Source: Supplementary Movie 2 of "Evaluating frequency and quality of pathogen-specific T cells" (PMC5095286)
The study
The authors develop a fluorescence microscopy assay that follows intracellular calcium in individual human CD8 T cells. The cells are packed into a monolayer on antibody-coated (non-blocking anti-LFA-1) glass, so that neighbouring cells can present added peptides to each other.

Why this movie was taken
It is part of setting up the assay with T-cell clones of known specificity. The cells are the human CD8 T-cell clone 68A62, which recognises the HIV peptide IV9 on HLA-A2. Here they are given a different peptide, GL9 from influenza matrix protein, at 10^-4 M, as the comparison for cognate peptide. Cells are loaded with Fluo-4 (green, brighter when calcium rises). Single panel, one selected field, widefield microscope with a 10x objective. Images were taken every 30 s for about 11 min; the file has 20 frames, so the exact time of each frame is unsure, as is whether the first frame precedes peptide addition. No clock or scale bar is visible in the frames supplied.

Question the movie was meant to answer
Does Fluo-4 fluorescence in the monolayer change over time with this peptide, and if so, in which cells and when?

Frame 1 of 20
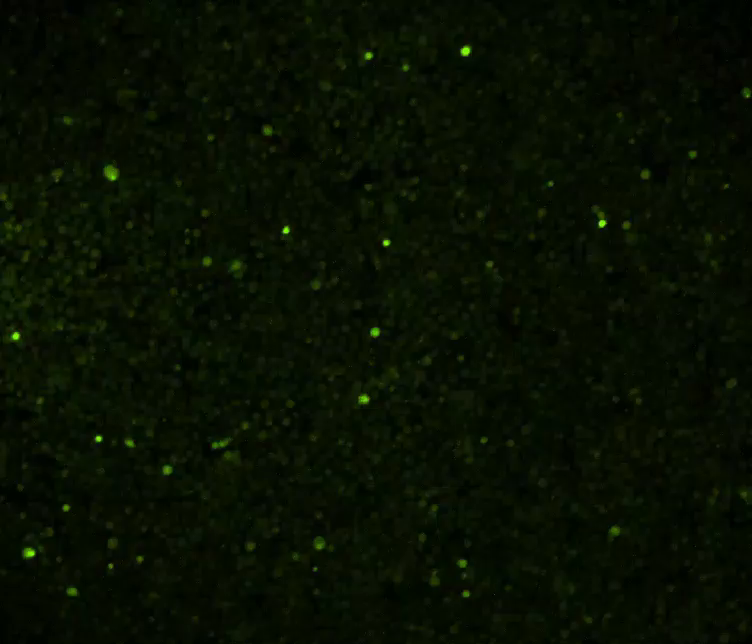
The CD8 T cells of clone 68A62 all carry one T-cell receptor, specific for the HIV peptide IV9 on HLA-A2, and in this packed monolayer each cell can act as both responder and presenter. Anti-LFA-1 on the glass holds them in place while leaving LFA-1 free to support contact between neighbours. Added peptide can load onto surface HLA-A2. From other work, a receptor that recognises such a complex signals through Lck, ZAP-70 and PLCγ1; IP3 then empties the ER calcium store, and STIM1 opens ORAI1 channels, so cytosolic calcium and Fluo-4 brighten within seconds to minutes. GL9 also binds HLA-A2, so it tests whether a presented but non-cognate peptide, even at 10^-4 M, triggers this pathway.

The population looks to be at rest: most cells are barely visible, as expected for low cytosolic calcium, although Fluo-4 intensity also depends on dye loading. A few dozen bright cells lie scattered and mostly isolated among dim neighbours. Because these may precede the peptide, they can't be read as a response; they are probably spontaneously signalling cells, damaged cells leaking calcium, or heavily loaded ones. Whether they flicker or stay bright should help separate these.

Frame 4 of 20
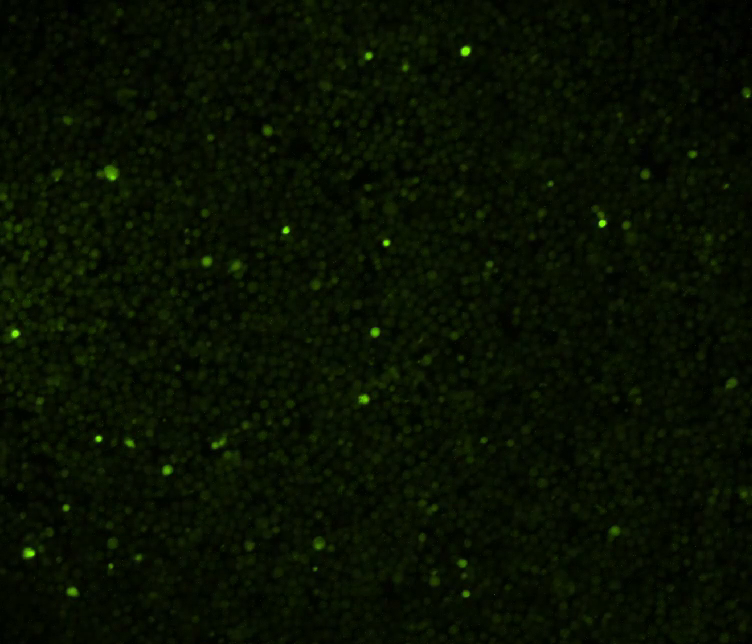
The clone remains at rest: no group of cells switches to high calcium over these three intervals, roughly a minute and a half. The dim cells now show as a continuous packed layer, but they sharpen everywhere at once while average brightness hardly changes, which is video compression clearing rather than a calcium rise. Their poor visibility in the first frame was therefore partly compression too, not only low calcium.

Most of the scattered bright cells are the same ones at nearly constant brightness. Such steadiness argues against brief spontaneous calcium spikes, although 30 s sampling could miss fast ones. It fits damaged cells that can no longer pump calcium out, or cells heavily loaded with Fluo-4; a sustained calcium plateau is also possible.

Two single cells do change. One dim cell touching an unusually large, bright cell lights up within one 30 s step and is slightly dimmer at the next. It could be answering its neighbour or signalling spontaneously; a membrane bleb from the bright cell is less likely, since it is about as large as other cells. A tapered cell near the field edge also gains signal, though compression makes its early rise uncertain. If GL9 is already present, its complexes with HLA-A2 have not visibly triggered the clone, but a delayed response can't yet be excluded.

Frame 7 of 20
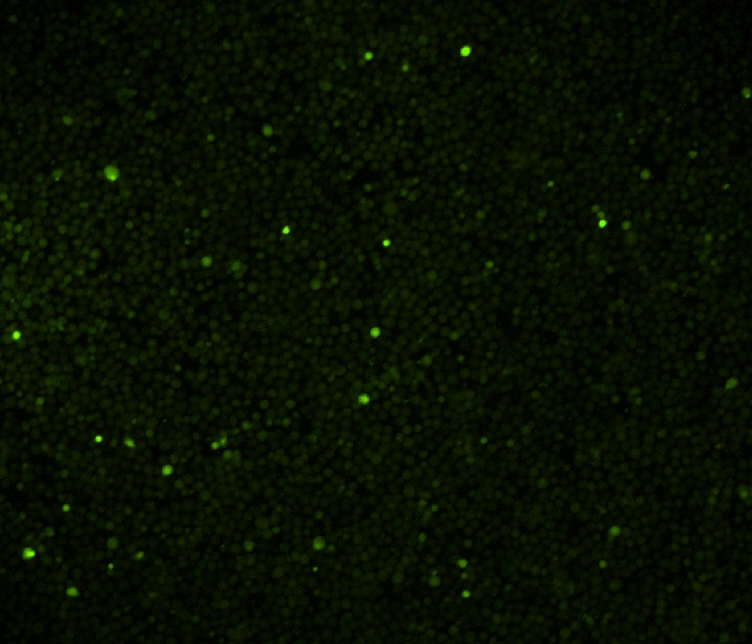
The clone still gives no collective calcium response: about three minutes into the movie the packed layer stays uniformly dim, and no cluster of neighbours switches on together. If GL9 is already on HLA-A2, the IV9-specific receptors are probably not binding those complexes long enough to drive PLCγ1 and open ORAI1, though the timing of peptide addition remains unknown.

A few individual cells do change. Three moderately bright cells, one of them far from the other two, fade progressively over these 90 s, and one isolated cell, barely visible before, brightens over the last two steps. The cell beside the large bright one, which lit up earlier, keeps fading. That fading, after a rise seen to begin, probably reflects calcium cleared by PMCA and SERCA pumps. The others may be doing the same, though dye leaking from a dying cell could look similar. The single riser suggests sporadic signalling rather than recognition, since every cell carries the same receptor. In other work, human T cells without any antigen also raise calcium intermittently through ORAI1 (PMC5747518).

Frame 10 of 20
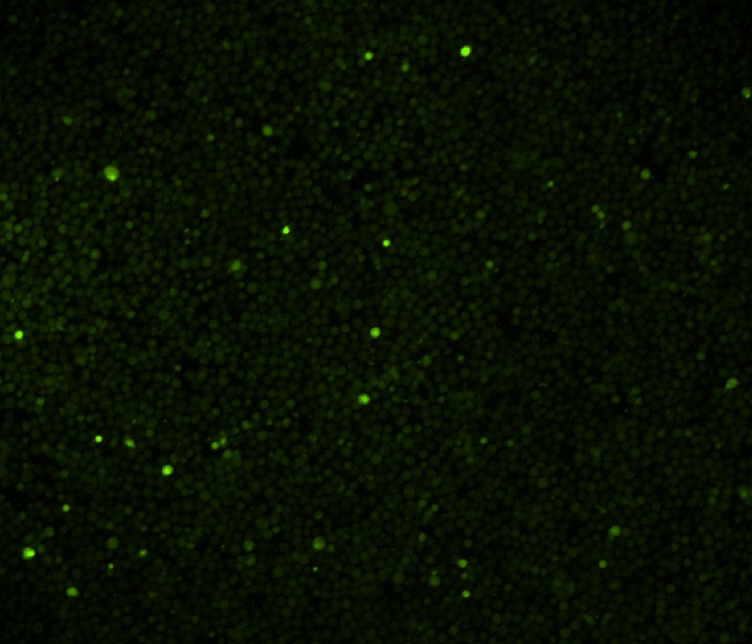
The clone still does not respond collectively: by about four and a half to five minutes the packed layer remains dim. In the companion movie of this same clone given its cognate IV9, cells begin to brighten about two minutes in, and by this stage about 80% have at least doubled their signal. If GL9 was added at a similar point, a slow first response is becoming unlikely.

Two single cells lose signal in different ways. One very bright, compact cell touching a dimmer one, with another just beyond, holds its brightness, then goes dark within one 30 s step, leaving only a faint fragment smaller than a cell. Pumps clearing calcium should leave a dim, whole cell, so this one probably ruptured and lost its Fluo-4, or detached. Its neighbours show no jump at that moment; one only continues a slow rise that began earlier. This supports the idea that some steady bright cells were damaged. A moderately bright cell elsewhere instead fades over about 90 s nearly to the level of its neighbours, which better fits calcium being pumped out after a spontaneous rise, though slow dye leakage remains possible.

Other single cells gain calcium. One dim cell at the field edge lights up within one step and is back to baseline 60–90 s later, and one of the cells that faded earlier begins to rise again, which marks it as living and signalling.

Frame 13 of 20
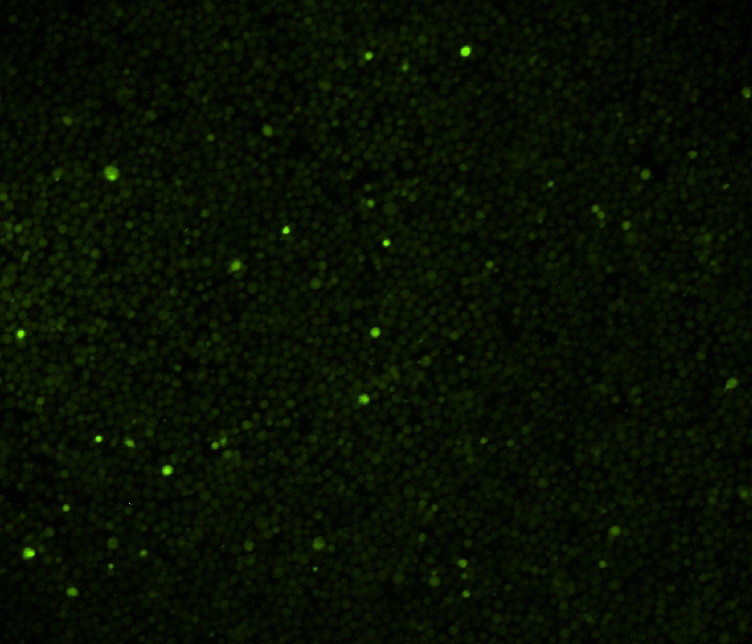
The clone still shows no shared response. Over these 90 s, to about six or seven minutes, calcium rises only in single, well-separated cells while the packed layer stays dim. One cell near the edge of the field brightens within one 30 s step, then loses roughly half its extra signal at each following step, so it is nearly back among its dim neighbours by the third. This quick rise and slower fall fits a brief store release or channel opening, then clearance by pumps. A second cell, one of those that faded in the first few minutes, completes a new rise within a minute and stays bright, so it is probably alive and signalling repeatedly. A third brightens only at the last time point.

Their neighbours, which carry the same receptor and should present the same peptide, do not follow. The rises are therefore probably spontaneous signalling, although rare weak triggering by GL9 can't be excluded. Most steady bright cells are unchanged, but one shifts by a fraction of a cell diameter, so it may be alive and crawling, or just loosely attached. Bright and steady need not always mean dying.

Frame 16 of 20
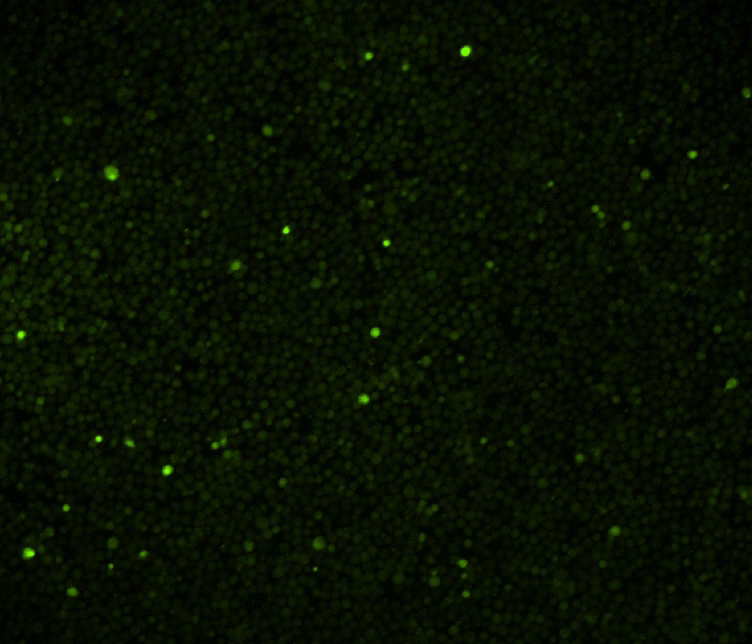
The clone still behaves as a resting population: by about seven and a half to eight and a half minutes the packed layer stays dim, and calcium changes only in separate cells, at different times. The cell that had just brightened loses about a third of its signal in one 30 s step and more than half by the second, but it stays slightly above its neighbours. Another, raised for several minutes, now declines gradually. Both fit pumps lowering calcium, at different speeds, perhaps because entry through ORAI1 stops abruptly in one and tapers off in the other.

One cell that faded in the first few minutes climbs again, most steeply in the last step, to above its starting brightness; such a rise probably reflects renewed entry through ORAI1, although stores could contribute. A repeat signal of this kind argues against a simple leaking membrane. A third kind of change is a cell that appears midway and is still visible 30 s later, and one or two faint cells emerge towards the end.

The cells beside these risers do not follow, so the signal is not spreading. Recognition of an abundant shared peptide should recruit many cells of one clone, so this scatter favours spontaneous activity over GL9 recognition, but rare weak triggering remains possible. Most persistently bright cells are little changed.

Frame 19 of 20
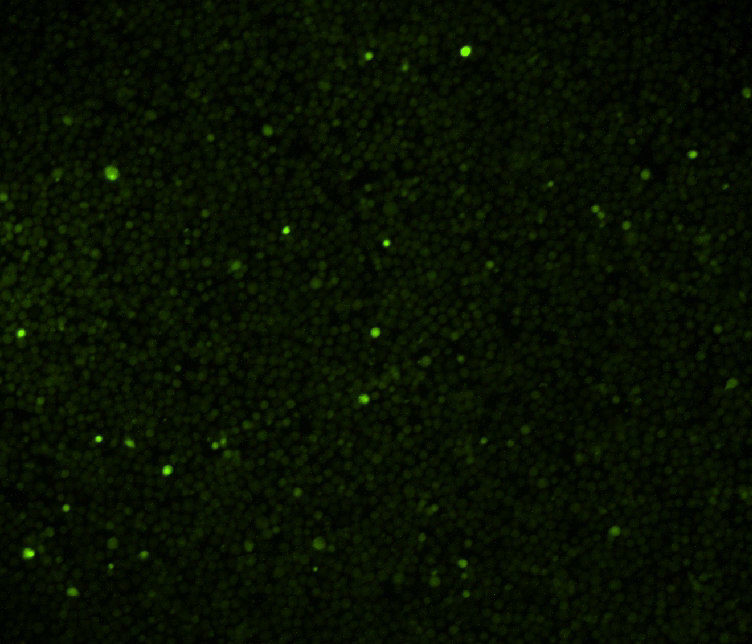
The clone stays at rest nearly to the end of the movie, about nine to ten minutes in: the packed layer remains dim and no group of neighbours raises calcium together. In the companion movie, the same clone given IV9 has about 90% of its cells raised at least twofold at this stage, so its receptor pathway can work in this assay. Here the silence reflects the peptide, if GL9 has been added.

Single cells still signal briefly. One brightens within a 30 s step and is mostly dim at the next; it is the same cell that spiked about two minutes earlier, so it is firing repeatedly, with stores or ORAI1 opening again after the pumps have cleared the first rise. A second cell rises at the same time and fades over the next 60 s, and a more diffuse one that lit up earlier keeps fading.

Two cells about two cell diameters apart signal one after the other: the first is still fading when the second lights up. Both are visible together, so this is not one cell crawling; whether the first influenced the second can't be told from one pair.

One persistently bright cell shifts by part of a diameter and returns, which suggests wobbling on a loose attachment more than directed crawling.

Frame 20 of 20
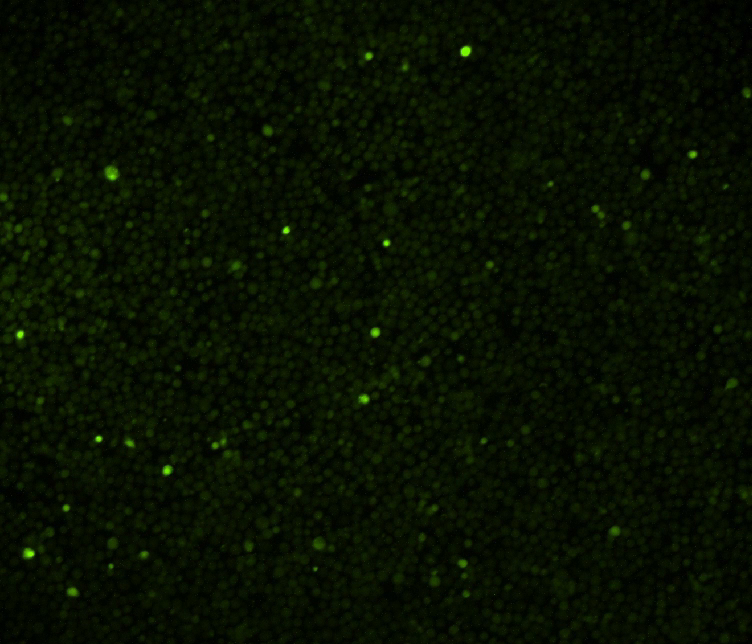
The clone ends the movie as it began, at rest: in this last step, roughly 30 s, the packed layer stays uniformly low. Only two faint rises appear, one in a dim cell and a weaker one in a cell that was bright at the start and faded by about five minutes; that second rise suggests it is still alive. Most scattered bright cells keep nearly the same signal. One near the field edge shifts by a fraction of its diameter, consistent with a loose attachment or slight crawling, and one faintly raised cell dims further, which could be pumps clearing an earlier rise.

Over the whole movie, calcium changed mainly in single cells, at unrelated times, without spreading through neighbours that carry the same receptor. No more than about 0.2% of cells stood above twice their usual signal at any moment, against about 90% late in the companion movie with IV9. The clone is therefore competent in this assay, and if GL9 was present, its HLA-A2 complexes were probably too poor a fit for the IV9-specific receptor to sustain PLCγ1 signalling, even at 10^-4 M. The sporadic and persistently bright cells form a background that a true response must exceed. What remains unshown is that GL9 was loaded; that needs a GL9-specific clone.

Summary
Clone 68A62 CD8 T cells share one receptor, specific for IV9 on HLA-A2, and in the packed monolayer each cell can present peptide to its neighbours. From other work, recognition activates PLCγ1, empties the ER calcium store and opens ORAI1, which would brighten Fluo-4. Here the clone stayed at rest for about 10–11 minutes: the packed layer remained dim and no group of neighbours raised calcium together. Its sharpening early on was video compression clearing. In the companion movie with IV9, the same clone begins to brighten at about 2 minutes, and about 90% of its cells at least double their signal.

Against the quiet layer, a few dozen scattered cells were bright from the start and mostly stayed so, probably because they were damaged, heavily loaded with dye or held at high calcium. Some moderately bright cells faded over the first 3–5 minutes. One compact bright cell lost its signal abruptly at about 4 minutes, probably by rupture or detachment. From about 1 minute to the end, single cells rose and often fell again within 1–2 minutes, consistent with brief calcium entry or release followed by pumping. Several did so more than once.

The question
Fluo-4 does not rise across the monolayer with GL9. It changes mainly in isolated cells at unrelated times: clear risers at frames 3, 6–7, 8, 10–11, 13, 15–16 and 17–18, and several fading cells. No more than about 0.2% of cells stand above twice their usual signal at any time. The movie answers clearly whether and where fluorescence changes. With the IV9 movie showing that the clone can respond, non-recognition of GL9 is the likeliest reading. Still, the time of peptide addition is unknown, GL9 loading is not shown, and rare weak triggering or spikes shorter than 30 s could be missed.

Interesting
First, some cells signal repeatedly. One is moderately bright at the start, dims by frames 7–13, then becomes brighter than before from frame 16. A second fades by frame 8 and peaks at frames 12–13. A third spikes at frame 13 and again at frame 17, about two minutes apart. They are probably alive; human T cells without antigen also show intermittent ORAI1 signals in other work (PMC5747518). Faster imaging without peptide, with and without an ORAI1 inhibitor, would test this.

Second, the compact bright cell that vanished left only a small fragment, and its neighbours did not jump. Rupture seems likelier than calcium clearance, but detachment is possible. A membrane-impermeant DNA dye with brightfield imaging would separate them; ATP released by rupture could be measured too.

Third, one tapered cell is raised almost throughout: its taper is visible by frames 3–4, its signal peaks around frames 14–15, and it has lost about a third by frame 20. It is a different cell from the round one that rises at frames 6–7. It may be polarised, with a uropod and sustained calcium entry, but at 10x I am unsure. Higher magnification with a uropod marker such as CD44, and a ratiometric calcium dye, would tell.

